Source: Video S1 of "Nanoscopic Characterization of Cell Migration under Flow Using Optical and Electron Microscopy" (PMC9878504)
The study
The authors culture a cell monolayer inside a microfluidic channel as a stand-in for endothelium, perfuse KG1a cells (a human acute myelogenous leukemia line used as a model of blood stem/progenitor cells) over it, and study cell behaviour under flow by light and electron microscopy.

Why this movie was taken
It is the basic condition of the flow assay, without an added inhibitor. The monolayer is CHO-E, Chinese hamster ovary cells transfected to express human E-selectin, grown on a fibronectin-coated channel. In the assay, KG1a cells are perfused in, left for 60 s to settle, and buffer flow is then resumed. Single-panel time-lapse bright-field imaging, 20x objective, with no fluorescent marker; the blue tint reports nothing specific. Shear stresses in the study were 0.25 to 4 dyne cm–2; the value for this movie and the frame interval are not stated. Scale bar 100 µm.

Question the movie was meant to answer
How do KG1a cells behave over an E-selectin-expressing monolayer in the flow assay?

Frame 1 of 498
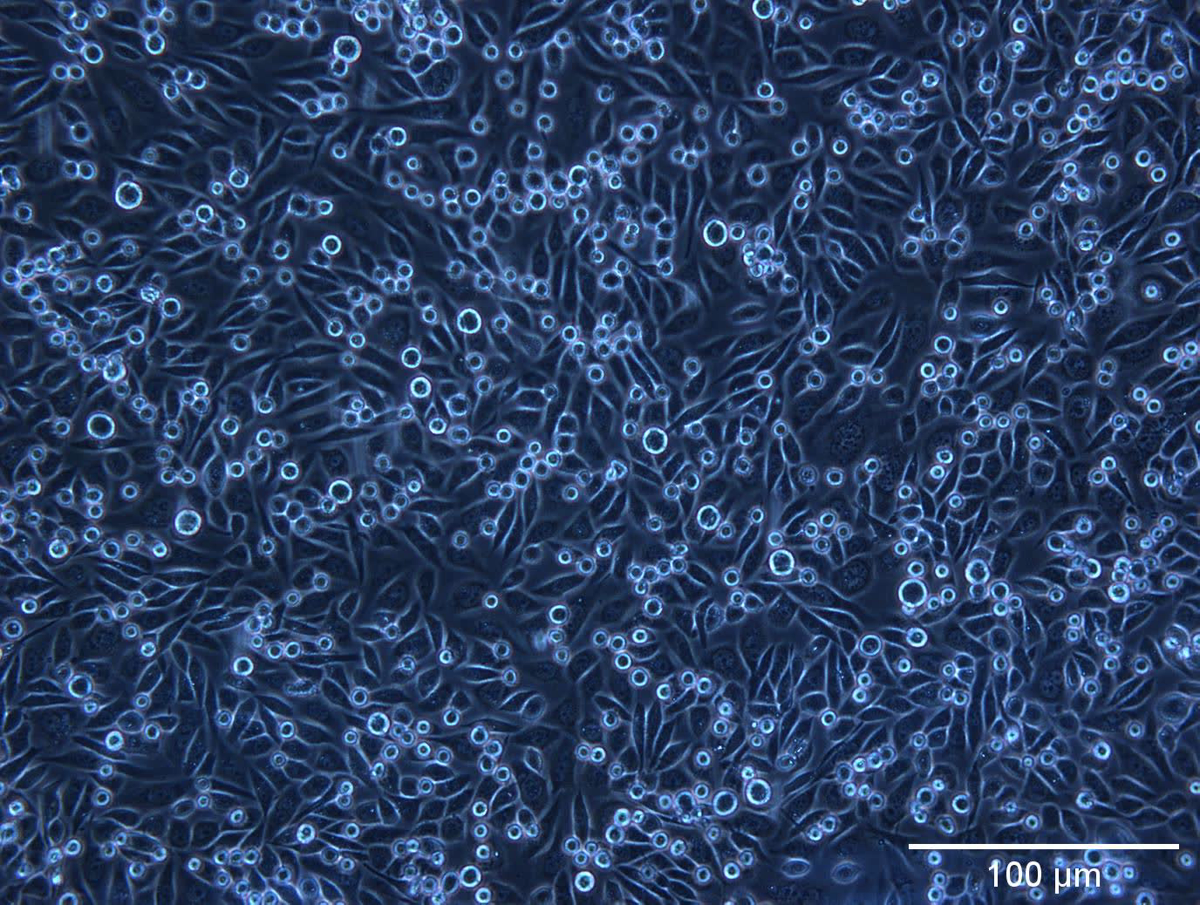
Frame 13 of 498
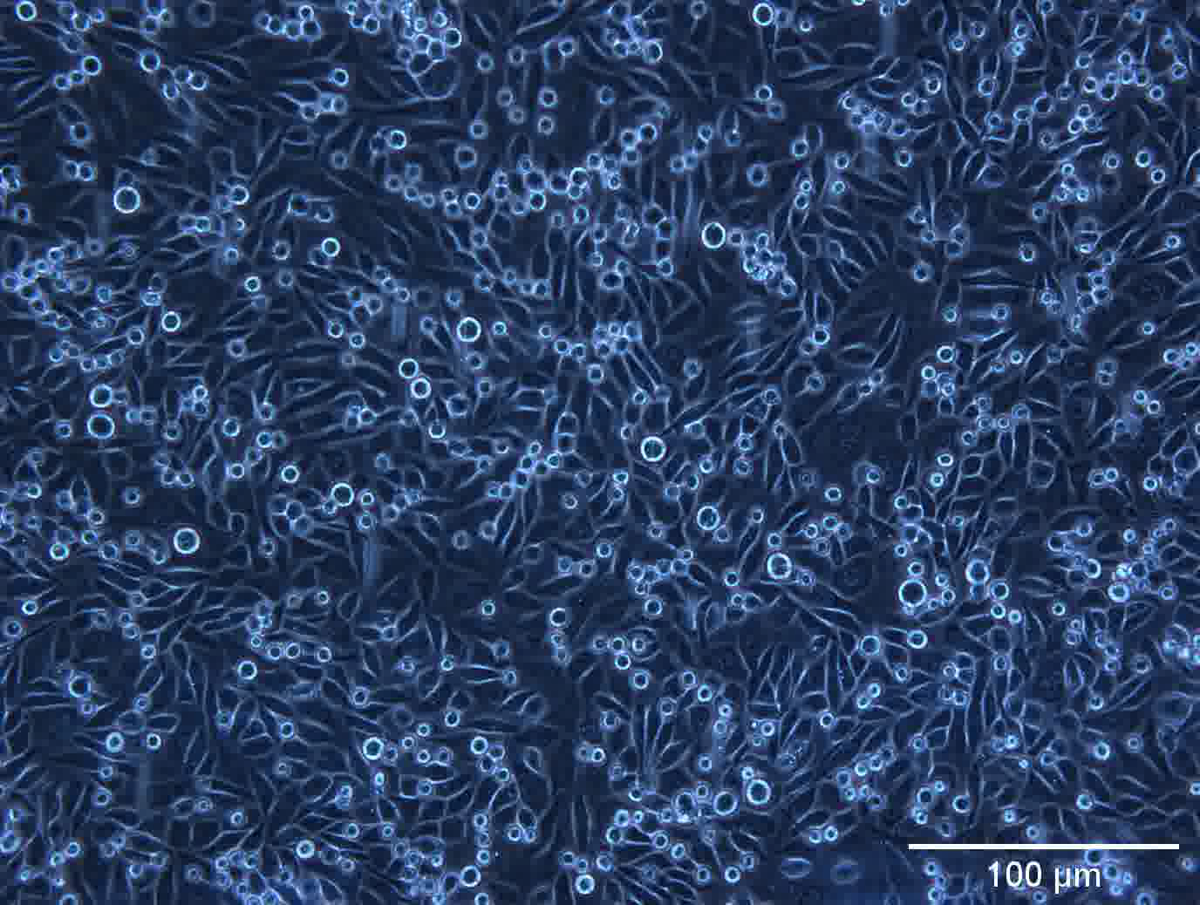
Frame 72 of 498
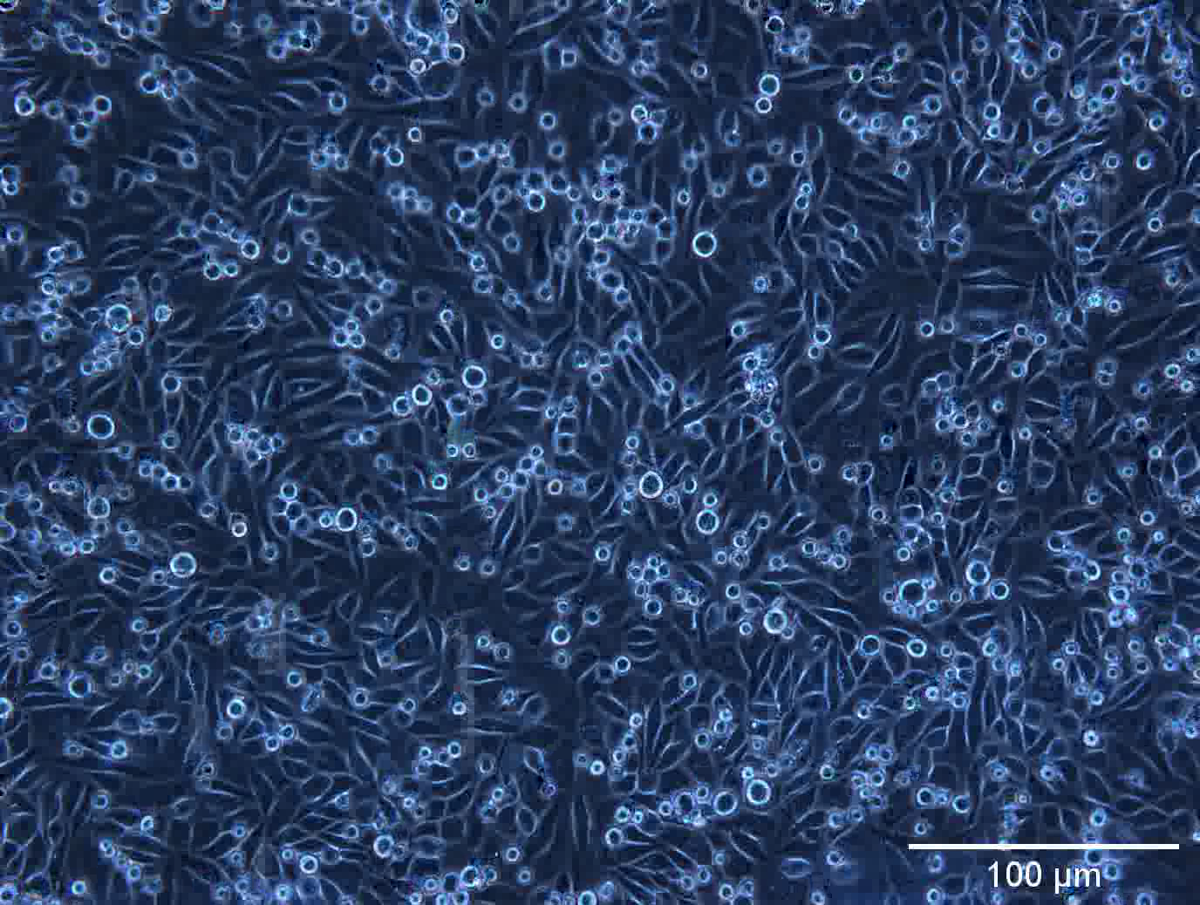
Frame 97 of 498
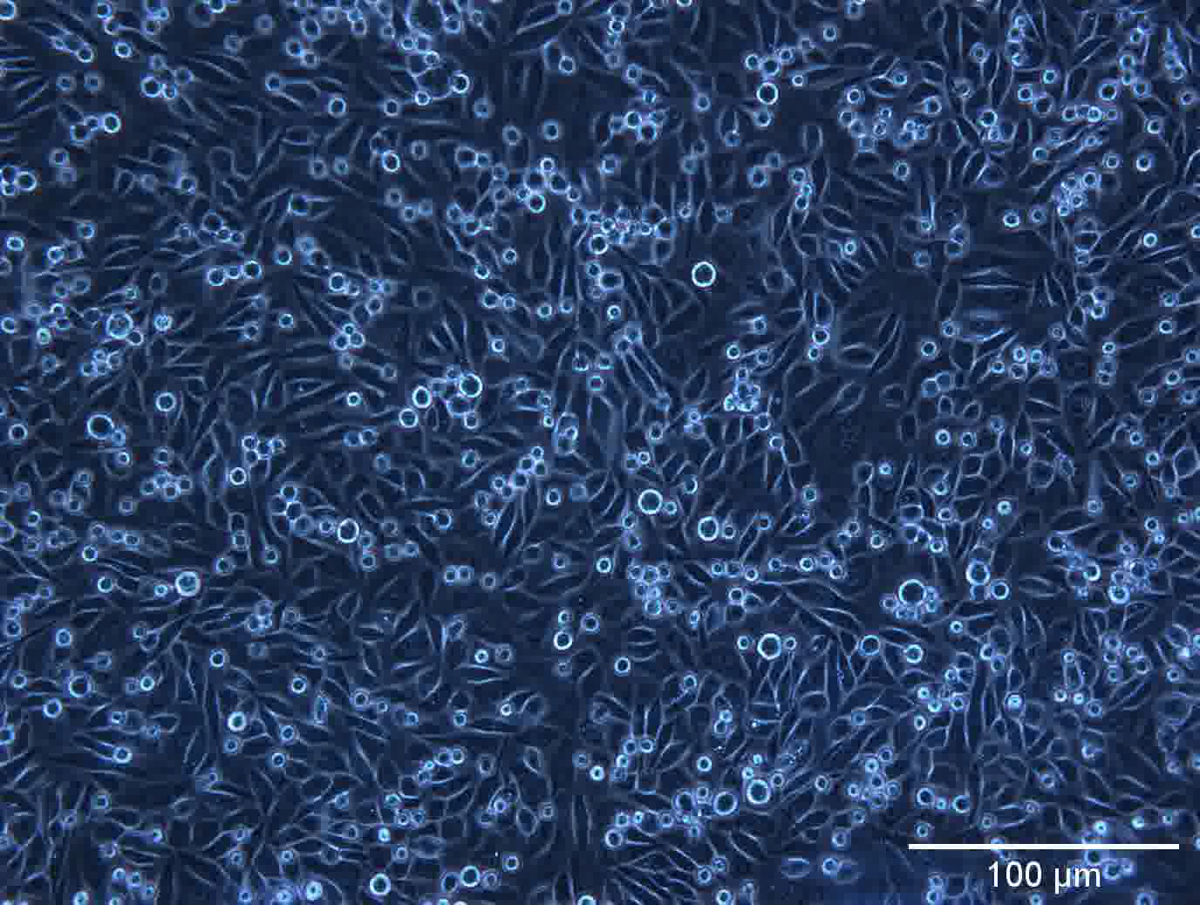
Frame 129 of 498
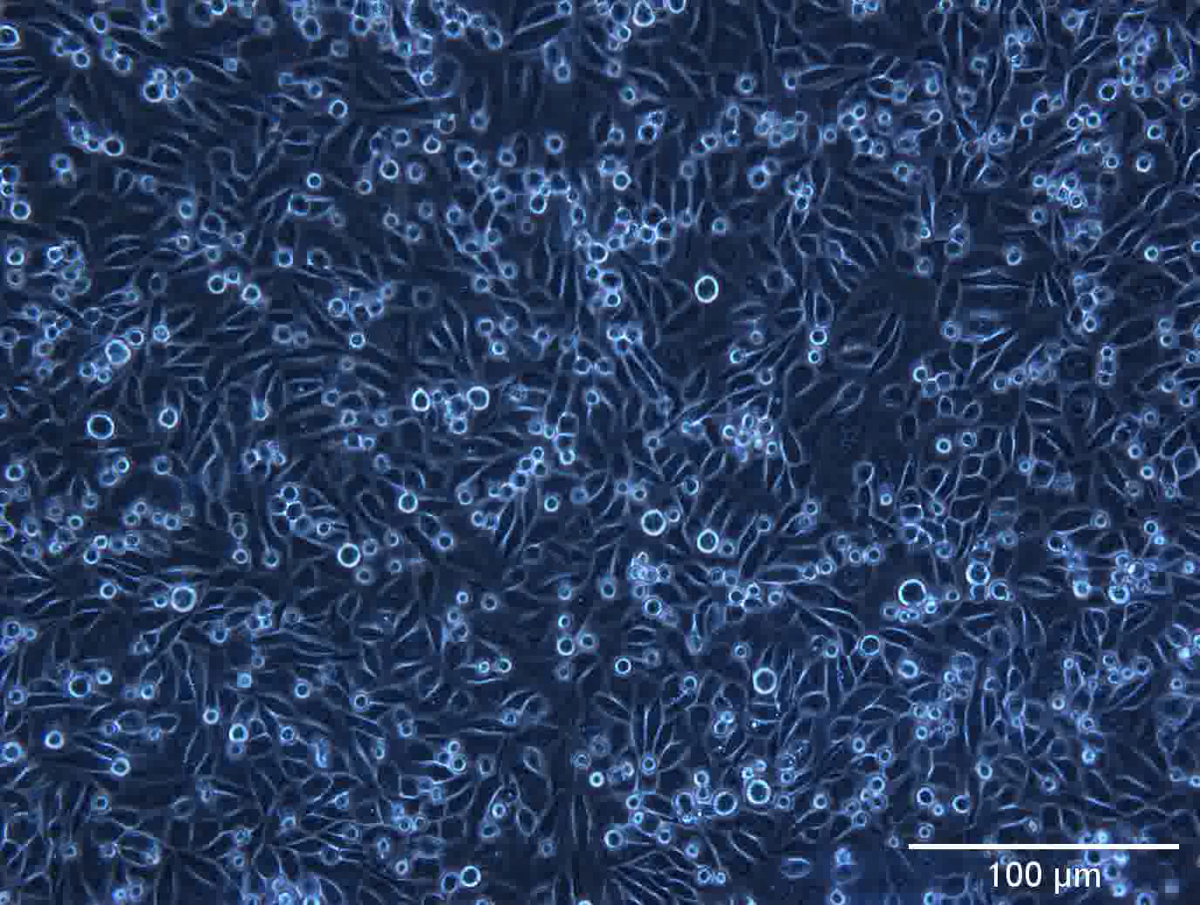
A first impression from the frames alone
Near-arrest is reversible: cells that look fixed for tens of frames later roll away. Seen: the first cell moves only about 2 µm in the first 70 frames, then speeds up gradually, covering about 14 µm between frames 281 and 313, and nearly stops again by frames 461 to 497. The second, near the upper-left corner, moves only a few micrometres between about frames 326 and 409, then about 26 µm from 445 to 497. Both stay round. Inference: slow and fast states belong to the same cells, so immobility over a short window does not separate KG1a from rounded CHO-E, and the fraction counted as rolling depends on how long each cell is watched. Patchy E-selectin, slow changes in receptor clustering on the KG1a cell, or shelter by neighbours could drive the switch.

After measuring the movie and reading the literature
Rolling leukemia cells stall, then roll again
In one movie, two hand-followed cells and nine of 316 automatically tracked moving cells clearly stalled for many frames and then rolled on over a carpet of E-selectin-bearing cells, an example of the jerky rolling already known; why they stall was not tested.

First, what could not be tested: there is no E-selectin or height map of this field, no second uninhibited CHO-E movie, and no marker separating KG1a from CHO. The cause of stalling is therefore inferred throughout.

A cell rolling on selectins is held by a few bonds that keep breaking and re-forming, so uneven progress is expected. The question was whether cells that look fixed for tens of frames really move off later.

They do. Cell A creeps 1.7 µm in 72 frames, covers about 14.6 µm over frames 277-313, then slows and quickens again; cell B creeps 2.9 µm over 325-409 and then covers 26.5 µm over 445-493. A fixed cell wanders by only about 1.5 px. Two details need correcting: A is swept off the aggregate in frame 485 rather than staying to 497, and B is oval while slow, having arrived from upstream.

Beyond these two, 9 of 316 movers pass a strict test for stalling and then rolling; 32 of 41 automatic candidates fail it, so the true frequency is unknown. No tracked cell moved more than 8 µm with EDTA (0 of 221) or on CHO-K (0 of 35). Among 158 long movers, 17% of 24-frame windows look static, 4% at 72 and 1% at 144. So watching time matters, as the reader said; but these cells were selected for moving, so stalled KG1a among the 126 static tracks are not counted.

Speeds form one broad distribution, which does not favour two discrete states but does not exclude them. Population speed was steady, which argues against a flow stop. Different cells at the same spot, more than 72 frames apart, have correlated speeds (r about 0.3), fading beyond 6-9 µm. This points towards an uneven monolayer, which the paper's E-selectin measurements allow, but it explains only about a tenth of the variance, in one field. Slow cells also have somewhat more close neighbours (downstream 27% versus 22%), and A and B both touched other cells while slow. Their size leaves doubt that they are KG1a: one large cell on CHO-K creeps and stretches without selectin.

The source paper's Fig 3b already plots velocities falling to near zero, with one of three recovering, and jerky stop-and-go rolling is well described (PMC1839892). The finding is an ordinary property of selectin rolling. What remains is a weak speed-by-place correlation that would need a second field and an E-selectin map.

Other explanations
1. Mechanical hold by neighbours or aggregates. For: A lies on the aggregate at about 433-484 before release; B abuts other cells at about 205-445; across movers, a downstream neighbour within 24 px is present in 27% of 756 slow versus 22% of 1,479 mobile samples, and mean upstream neighbours are 0.36 versus 0.20. Against: the downstream difference is small and most slow samples have no such neighbour. About 35% as the cause in A and B, 10-15% as the main population cause.
2. A and B are loosened CHO cells. For: rings of 10 and 14 px against a mover median of 7; on CHO-K one very large round cell creeps and becomes pointed upstream without selectin, though it never reached 8 µm. Against: B came from upstream; 12 movers with radius above 9.5 px rolled at a median 15.2 µm/72 frames; no control cell did. About 20% for B, 10% for A. The 9 strict cells are 7-8 px.
3. Track swap. Excluded by image series for A to 484 and B; real for some of the 32 switches that failed the strict test.
4. Compression freezing or flow change. Freezing is excluded for tens of frames; a flow change is unlikely from steady population speed.
5. Internal two-state switching or receptor clustering on KG1a. The pooled speed histogram has one mode with a tail, which does not favour it; no dwell-time fit was done, so it is not excluded.

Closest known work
Nearest: PMC9878504 (opened; source paper): same system, Fig 3b plots near-zero and recovering velocity.
PMC1839892 (opened at passages): says leukocyte rolling shows 'an irregular, jerky stop-and-go pattern along with highly fluctuating rolling velocities'. Same kind of behaviour; it is a simulation and quotes 0.1-0.16 s neutrophil pauses on P-selectin. The frame interval here is unknown, but stalls of 72 frames are probably much longer.
PMC4928115 (opened at passages): tether breaks give forward microjumps of neutrophils on P-selectin; a possible mechanism, other cell and substrate.
PMC8280113 (opened at passages): KG1a roll more slowly on denser recombinant E-selectin; consistent with patchiness, artificial surface.
PMC7548125 (abstract only): endothelial receptor clustering affects capture and rolling.
Left as new: longer stalls documented in this assay, and the weak speed-by-place correlation in one field.

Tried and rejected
First all-frames load failed on memory and a first detector run returned nothing; both redone. Automatic switch counts (41-44) rejected as a frequency because 32 of 41 failed the strict test. A first place comparison (other cells' mean minimum speed 2.1 at slow versus 4.8 µm/24 frames at fast sites) was set aside because it did not separate visits in time; a check replaced it. Neighbour shelter: small effect. Two-state reading: one-mode histogram, no dwell fit. The frame interval could not be recovered, so no µm/s. CHO-K has few round cells and both controls have no movers, so they test selectin dependence of rolling, not the cause of switching.

